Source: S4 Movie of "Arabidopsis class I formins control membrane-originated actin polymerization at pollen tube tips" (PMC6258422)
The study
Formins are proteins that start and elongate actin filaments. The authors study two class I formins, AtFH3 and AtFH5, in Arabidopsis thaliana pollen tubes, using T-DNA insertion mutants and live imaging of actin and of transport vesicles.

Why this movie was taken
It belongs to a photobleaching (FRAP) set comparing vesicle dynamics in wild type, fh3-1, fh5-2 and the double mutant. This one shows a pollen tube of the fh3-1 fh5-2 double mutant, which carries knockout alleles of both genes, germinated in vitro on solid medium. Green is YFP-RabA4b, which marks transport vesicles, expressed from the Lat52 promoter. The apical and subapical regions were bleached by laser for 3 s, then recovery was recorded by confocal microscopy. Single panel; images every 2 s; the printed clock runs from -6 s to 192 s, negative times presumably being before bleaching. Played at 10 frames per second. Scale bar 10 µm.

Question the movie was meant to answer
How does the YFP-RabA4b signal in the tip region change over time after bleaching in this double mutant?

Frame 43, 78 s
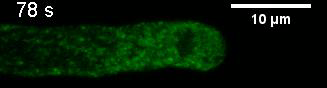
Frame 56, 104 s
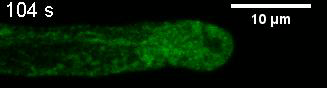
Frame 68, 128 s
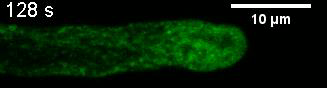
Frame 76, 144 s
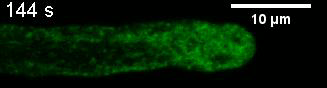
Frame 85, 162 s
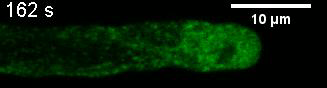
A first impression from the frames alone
Vesicle-poor patches seem to be born on a regular beat of about 30 s. New gaps in the RabA4b pool open at roughly 62, 92, 124, 156 and 188 s, each about 2-3 µm behind the tip, and then slip back, cross the dome or break up. The intervals are about 30-32 s. The notes treat the gaps as repeated events but do not remark on the timing. Pollen tubes are known to oscillate in growth, calcium and apical actin. A regular beat would suggest that gap entry is gated by an oscillator, for example a cyclic weakening of whatever apical actin remains, rather than by random leakage of organelles (inference). Five events, some judged by eye, plus extra small gaps near 44, 144 and 180 s, make the rhythm tentative. A rounded gap already stood in the dome at -2 s, so bleaching did not create the phenomenon, though it could have set its phase.

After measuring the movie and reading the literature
Vesicle gaps recur, but no proven 30-second beat
In one pollen tube lacking two actin-building formins, dark vesicle-poor patches keep appearing near the growing tip, but measuring every frame gives uneven intervals, and the single weak hint of a 30-second rhythm depends on which part of the tip and of the movie is used.

Stated first: the tests that would settle this cannot be run. There is one double-mutant vesicle tube, no z-stack, no organelle marker, and no calcium or actin signal in the same cell.

What is seen is solid in that one tube. Dark, vesicle-poor patches of at least 0.5 µm² occupy its dome in 60 of 75 frames after 44 s, against 6 in a wild-type tube, 14 in fh3-1 and 24 in fh5-2. Patches were there before the laser pulse, so bleaching did not create them. With one tube per genotype, the genetic contrast is only suggestive.

The claim is that patches are born every 30-32 s. A distance-from-tip kymograph does show slanting dark bands between 62 and 160 s, and the front of the dome re-darkens about five times. The spacing is uneven, however: troughs between darkenings are 20, 40 and 32 s apart. A patch reaching 2.19 µm² already stands at 44-56 s and shrinks before the "birth" at 62 s; patches totalling 2.88 µm² precede the one at 92 s; and the 156 s event is the 140-154 s patch re-darkening as it shifts tipwards. Automatic tracking gives three to seven starts depending on threshold, and never matches more than two of the four testable births within 4 s.

Spectral evidence is mixed. Over the whole dome, autocorrelation at 30-32 s is -0.16 to 0.02 for 5-6 µm windows and up to 0.25 for 4 µm. Narrow bands near the tip give p=0.02-0.07 for 27-36 s from 44 s onward, which favours the reader; including frames from 30 s gives 0.25-0.56, and a 1-5 µm band gives 0.24-0.28. Place and period both came from the claim itself, so this is circular support. None of three control vesicle tubes and not the one double-mutant Lifeact tube gave a usable signal. Tip speed is dominated by a 60 s component with a minor, untested 31 s peak.

The source paper does not discuss the patches or their timing in the passages read. Fig 3C, an unbleached tube, has three unequal dips about 32 and 36 s apart, a hint at most. The nearest known work reports 17 s calcium spikes and 48-49 s growth oscillations in Arabidopsis, and none in steady growth.

I conclude that irregular entry and wandering of vesicle-excluding bodies into an actin-poor dome is the best account (about 80%). That apical actin is low in double mutants is shown by the paper; that its loss admits the bodies, and that they are organelles, is inference. A loose oscillator stays possible (about 15%).

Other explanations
1. True oscillator gating entry, about 15%. For: all four items listed against the best explanation, plus the visible slanting bands at 62-160 s. Published Arabidopsis rhythms exist: growth 48.7 ± 4.3 s (one tube), Ca2+ spikes 17.2 ± 5.0 s (arrested tubes). Against: the front-band effect disappears when the series starts at 30 s, because the 44-56 s gap is out of step, or in a 1-5 µm band; period and place were taken from the claim made on the same movie, so the test is circular; steadily growing Col-0 tubes showed no detectable oscillation.
2. One body, or a few, wandering within or through the focal plane: a form of the best explanation, about 35% within its 80%. For: at threshold 0.55 one track spans 40-88 s and another 92-164 s; the lab-frame kymograph shows a nearly continuous dark ridge. Against: at 80-88 s one gap retreats while another lies nearer the tip, so one object alone is unlikely. Needs z-stacks; cannot be run here.
3. Bleaching artefact, about 3%. For: early dome dim and noisy. Against: gaps at -4 and -2 s; controls bleached in the same way have fewer.
4. Focus, scan or codec artefact, about 2%. For: compressed, display-scaled movie with some blocky edges. Against: shapes last many frames while surrounding vesicles stay sharp.

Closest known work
Nearest: PMC5853864 (opened), rhythms in Arabidopsis pollen tubes. Same: species, tip rhythms. Differs: growth/Ca2+/H+ at 48-49 s, Ca2+ spikes at 17 s, none detected in steady growth; no vesicle gaps.
PMC6092427 (passages opened): lily growth pulses, 39.1 ± 17.6 s, 6.3 µm wavelength. Differs: species and observable.
PMC7744591 (passages opened): apical actin as barrier to large organelles. Same: would permit entry. Differs: no timing.
PMC4892729 (passages opened): fim5 disorganised apical actin; no gaps or rhythm in those passages.
PMC6258422 (source): same movie, no gaps or timing discussed.
Left as new if it held: a rhythm of vesicle-gap entry. That is not established; the recurring gaps themselves fit the known barrier idea.

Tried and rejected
First segmentation lost part of the dome to the scale-bar mask; redone (a check failed, a check worked). Synthetic 31 s pulses were detected at p<=0.05 in 100% (jitter 3 s or less) and 55% (6 s) of runs. This shows that the test can see a beat, but the real front band also passes that criterion from 44 s, so it cannot be used to exclude a clock; my first draft used it that way, wrongly. I also withdraw the draft's "missing event" at 166-184 s, since the reader predicted none there, and its "no 30 s component" in tip speed: the spectrum peaks at 60 s (power 22.4) with a minor peak at 31 s (1.5), significance untested. Gap area against tip speed: -0.09 at lag 0, 0.44 with speed leading by 20 s, trend-prone and untested. The often-best 10-12 s period sits at the edge of the tested range and is not read as a rhythm. Random-quintet simulation (0-0.5%) counts against my reading but ignores the freedom to choose each onset frame.

